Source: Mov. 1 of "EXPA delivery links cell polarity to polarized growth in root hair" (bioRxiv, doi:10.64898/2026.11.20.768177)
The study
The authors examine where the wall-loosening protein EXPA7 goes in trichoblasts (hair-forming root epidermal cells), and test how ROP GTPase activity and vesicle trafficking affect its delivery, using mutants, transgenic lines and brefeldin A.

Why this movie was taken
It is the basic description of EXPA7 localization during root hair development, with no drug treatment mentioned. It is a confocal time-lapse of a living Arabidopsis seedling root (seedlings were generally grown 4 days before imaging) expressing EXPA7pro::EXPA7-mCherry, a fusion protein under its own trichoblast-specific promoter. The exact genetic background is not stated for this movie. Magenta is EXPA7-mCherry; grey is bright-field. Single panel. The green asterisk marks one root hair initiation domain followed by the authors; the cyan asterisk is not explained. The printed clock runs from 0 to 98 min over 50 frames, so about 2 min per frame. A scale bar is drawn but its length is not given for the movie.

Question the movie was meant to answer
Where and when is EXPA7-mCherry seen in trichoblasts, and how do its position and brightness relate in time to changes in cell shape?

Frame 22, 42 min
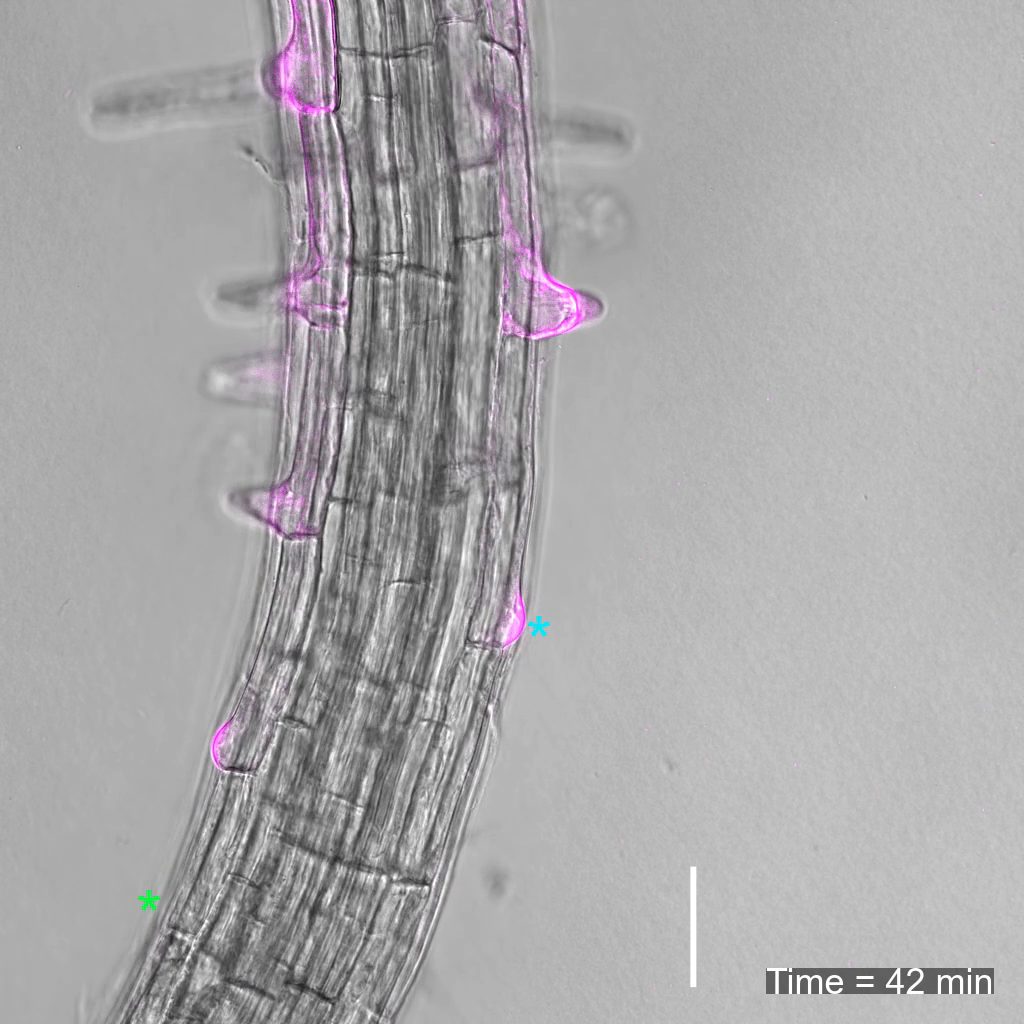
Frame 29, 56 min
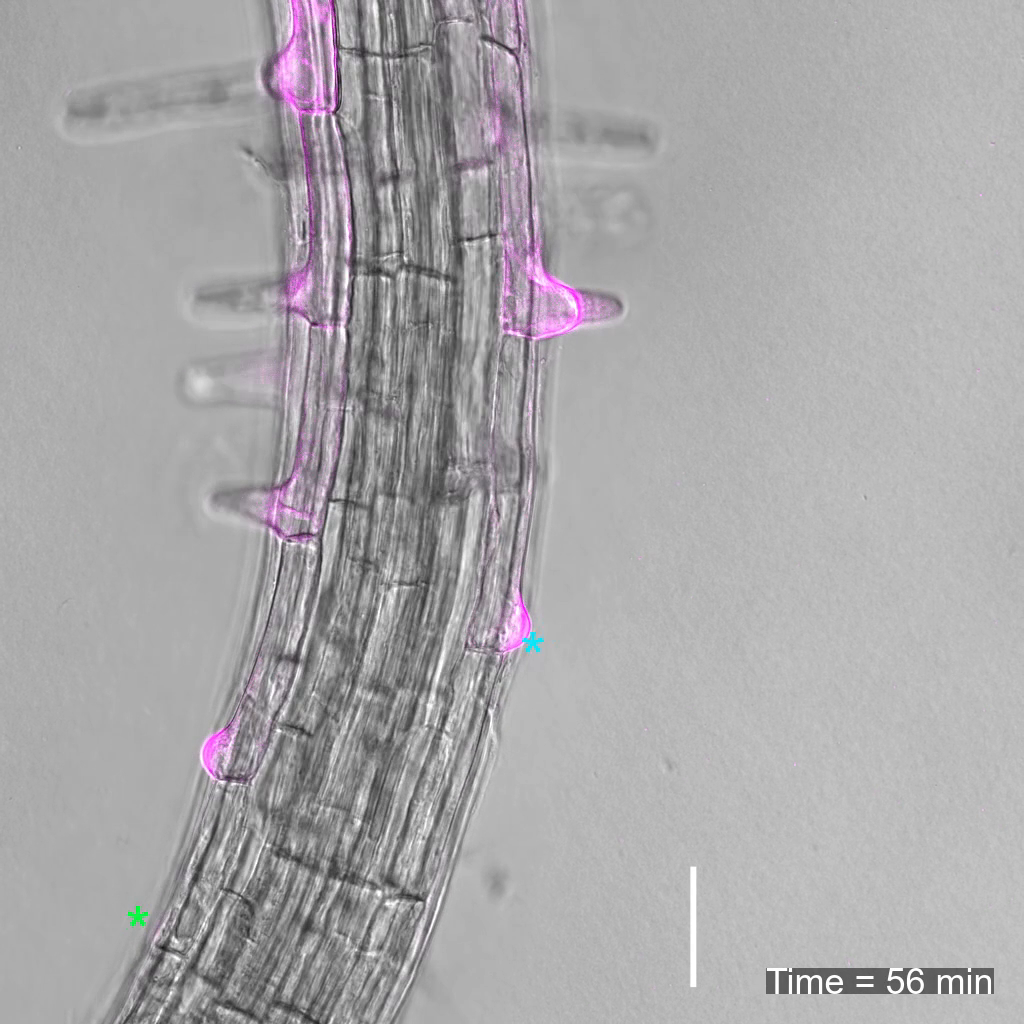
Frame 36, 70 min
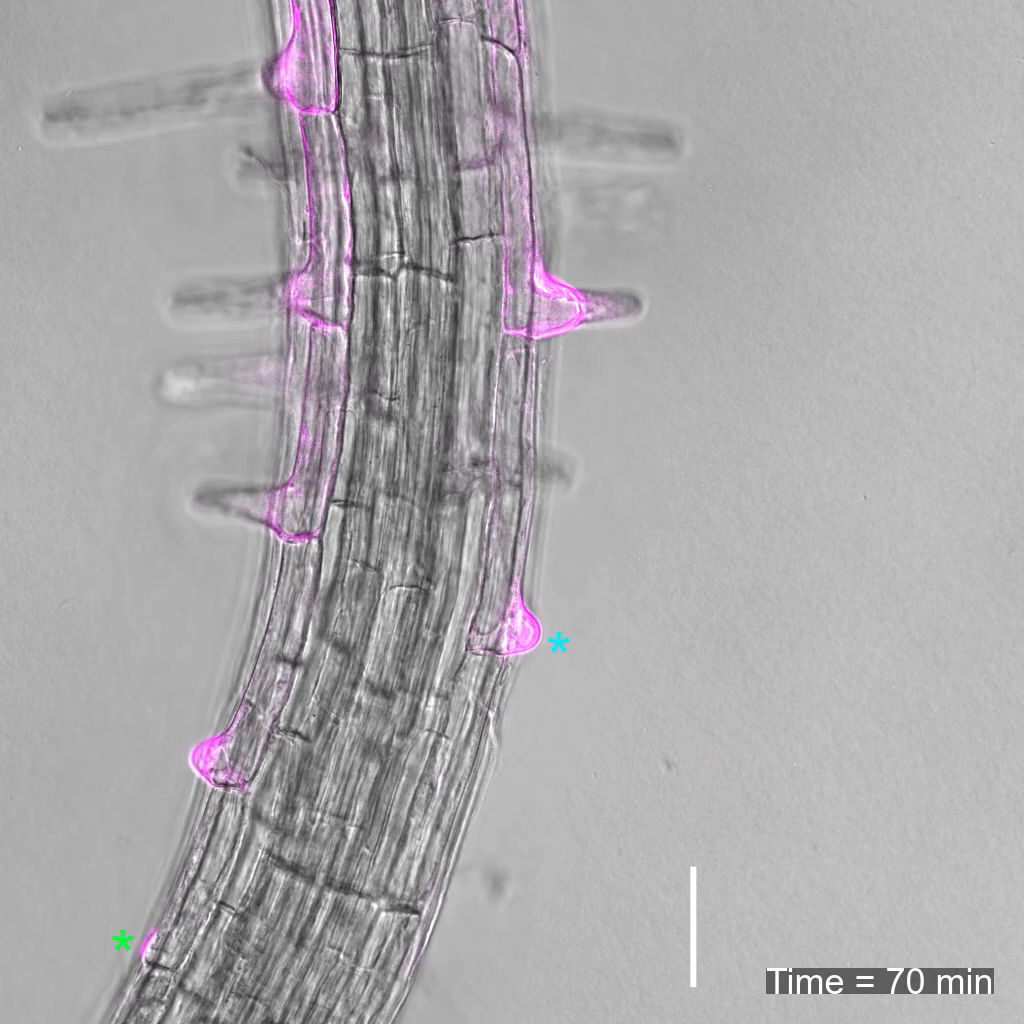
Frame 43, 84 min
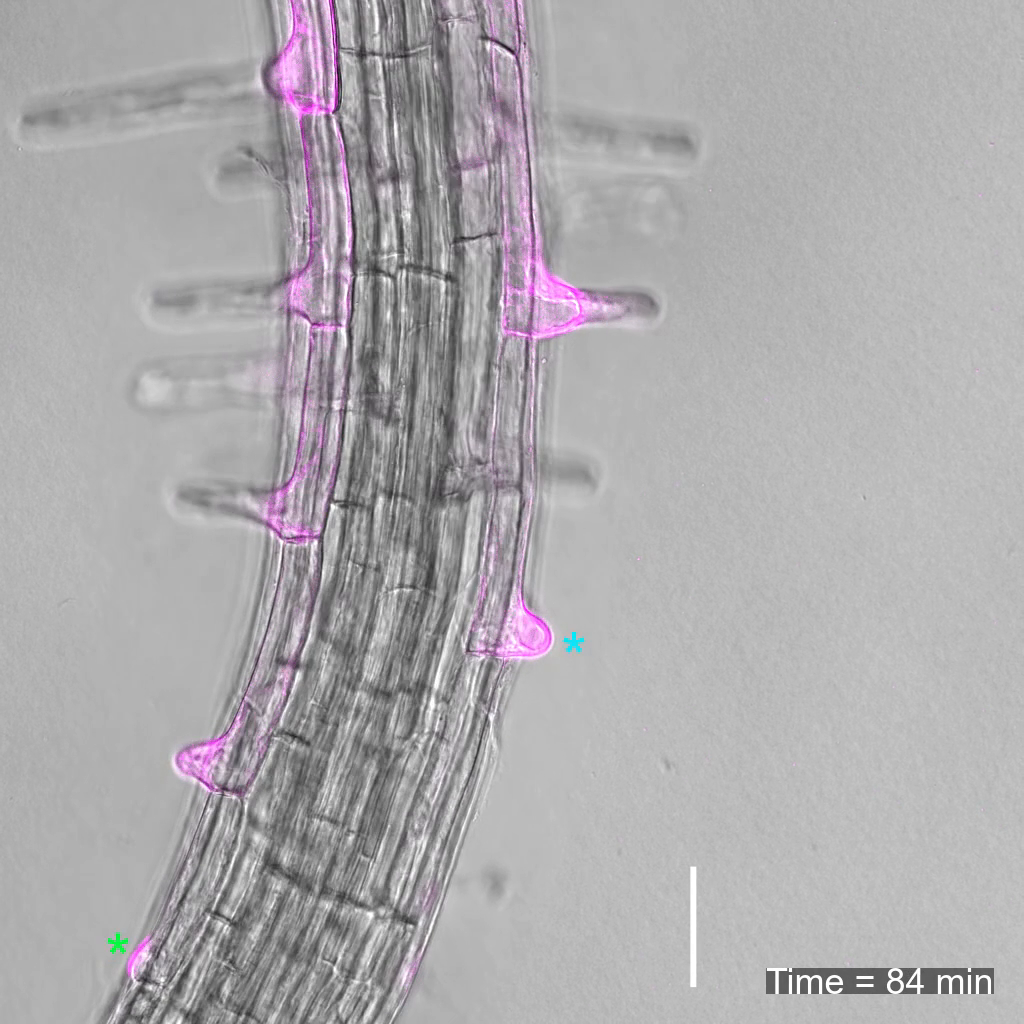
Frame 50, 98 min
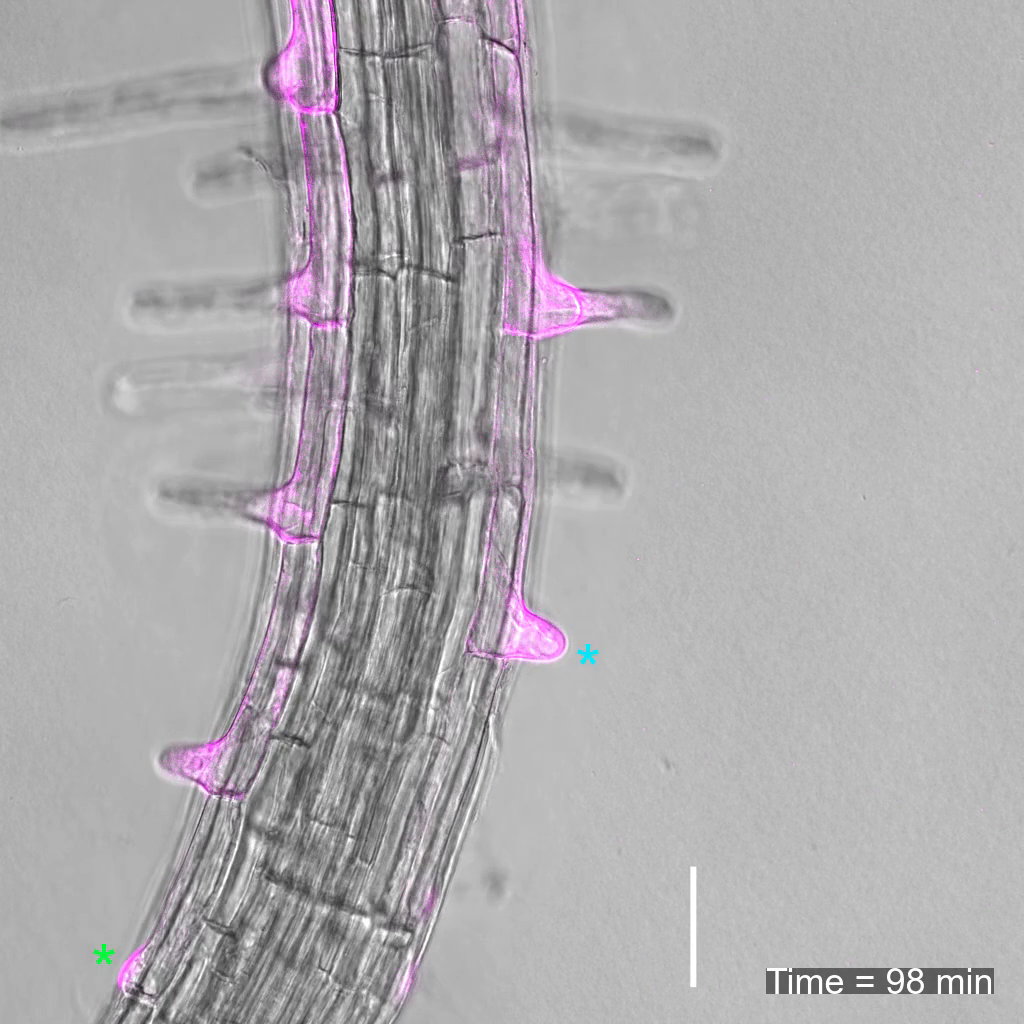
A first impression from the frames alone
EXPA7 dwells for roughly 20 min on a flat wall before that wall visibly yields. Seen: the green-marked cell gains a faint patch at about 50-56 min, a crescent by 70 min, and its wall starts to move out at about 70-76 min. The cyan-marked cell carries a patch from 0 min with clear curving only by about 28 min. Inference: EXPA7 presence alone may not be sufficient. A threshold amount, wall acidification (expansins act best at acidic pH in other work) or another ROP-dependent step could gate yielding. The whole onset is seen in only one cell, and a slight early curve could be missed.

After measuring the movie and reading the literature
No clear 20-minute wait before root-hair bulging
In the only root cell filmed in focus from start to finish (1 of 1), the wall begins to move outward soon after the wall-loosening protein EXPA7 appears, most likely within about 10 minutes, so the proposed 20-minute pause on a flat wall is mainly a bulge still too small to see by eye.

A root hair starts when a small part of a hair-forming cell's outer wall loosens and swells. The first reader proposed that EXPA7 sits on this wall for about 20 minutes before it yields, so something else must gate yielding. I timed protein and wall separately. Only one cell is filmed in focus from before onset, so every timing here is 1 of 1.

The patch is real. Signal leaves background for good at 46 min, rises from 53 min by a straight-line fit, and stands at 18% of its final level at 58 min and 63% at 70 min.

The wall is not still until 70-76 min. The dark outer edge starts outward at about 53-59 min. By 70 min it has moved 2.55 of a final 6.35 pixels, and a start at 70-76 min fits 7-10 times worse than 54.5 min. Eleven bands outside the patch, tracked the same way, move no more than 0.5 pixel either way by 70 min. At roughly one pixel per six minutes, the first part is easily missed by eye.

One check went partly against this. Green brightness, used as bright field, falls where magenta is strong, so the edge may partly follow the fluorescence. Moderate corrections leave the dark line at 52.5-53.5 min, and strong ones make it lose the wall. A second edge inside the wall gives 55-58.5 min corrected, but 63 min with a poor fit uncorrected. The likely lag is 0-10 min; the extremes, 46 and 63 min, would give 17. A short lead by EXPA7 is therefore not excluded, and a long one is unlikely rather than impossible.

The supporting case fails. The cyan cell is bowed in the first frame, 3.75 pixels over 59, and more bowed by 8 min. The left cell also begins curved. One lower-right cell keeps a faint patch without an obvious bulge for about 30 min, but it is out of focus.

The gate is untested: the movie has no pH or ROP signal. The authors already say that fluorescence precedes a distinct bulge and coincides with wall extension, and show this cell at 58, 64 and 98 min. Their yip4a/b and PIN2-promoter experiments address sufficiency better, and a review reports that low wall pH alone is also not enough. What remains new is a rough timing in one cell that agrees with the paper. The finding should be set aside.

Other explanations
These overlap and do not sum to 1.
1. A true short lead of EXPA7 (about 5-15 min) at a low level on a flat wall. For: 46 min signal against 53-63 min wall onset. Against: the lag is within drift error and depends on unequal detection limits; the straight-line EXPA7 onset (53 min) nearly equals the main wall onset. About 40%.
2. A true dwell of about 20 min gated by a threshold, acidification or a ROP step. For: pairing the earliest signal (46) with the latest edge estimate (63) gives 17 min. Against: that edge fit is poor; displacement is 1.45 px at 64 min and 2.55 at 70. About 8%. The gate itself is untested; no pH or ROP signal was imaged.
3. The early shift is root drift or rotation. For: large drift on the rootward edge before 54 min. Against: outside bands move at most 0.4 px outward by 70 min. About 10%.
4. The early shift is the tracker following fluorescence printed over the wall. For: green falls with magenta. Against: corrected inner bright line gives 55-58.5 min; the magenta ridge itself moves outward and is bowed from 62 min. About 12%.
5. Early signal is cargo beneath the wall. Not separable in the movie; a fixed-time plasmolysed Col-0 cell shows wall-associated signal. Cannot tell.
6. The lower-right cell is a true long dwell. About 15%; blurred.

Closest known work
Nearest: the source preprint itself (opened in passages): same cell and same order, no delay measured. PMC9363702 (passages): wall acidification at the site is absent before bulging and needed for it, but low pH alone is not sufficient; XET activity precedes the visible bulge; no EXPA7 timing. PMC6432664 (passages): ROP patches precede the visible bulge, and an EXP7 promoter reporter turns on just before the first bulges; not protein position over time. PMC2396171 (passages): EXP7 expression tracks bulging and might be induced by it. PMC7496891 (passages): ROPGEF3 precedes ROP at the site. The authors' 2026 PNAS expansin paper was searched for, not found, not read. Left as new: only a rough timing in one cell, which agrees with the preprint.

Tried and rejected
Profile-template displacement jumped between parallel edges. A dynamic-programming trace switched lines before 46 min; replaced by a follower seeded late. Parabola curvature of the magenta ridge was too noisy before 62 min to date onset, with one negative value at 60 min. Displacement as a linear function of EXPA7 level or its running sum fitted worse (0.47 and 0.39 px) than a hinge (0.11 px). My earlier statement that the edge trace does not use fluorescence is withdrawn after the overlay test. Micrometres not used because the movie bar has no stated length. Red saturation is small, 7 pixels at frame 30 and 192 at frame 50; no repeated frames.

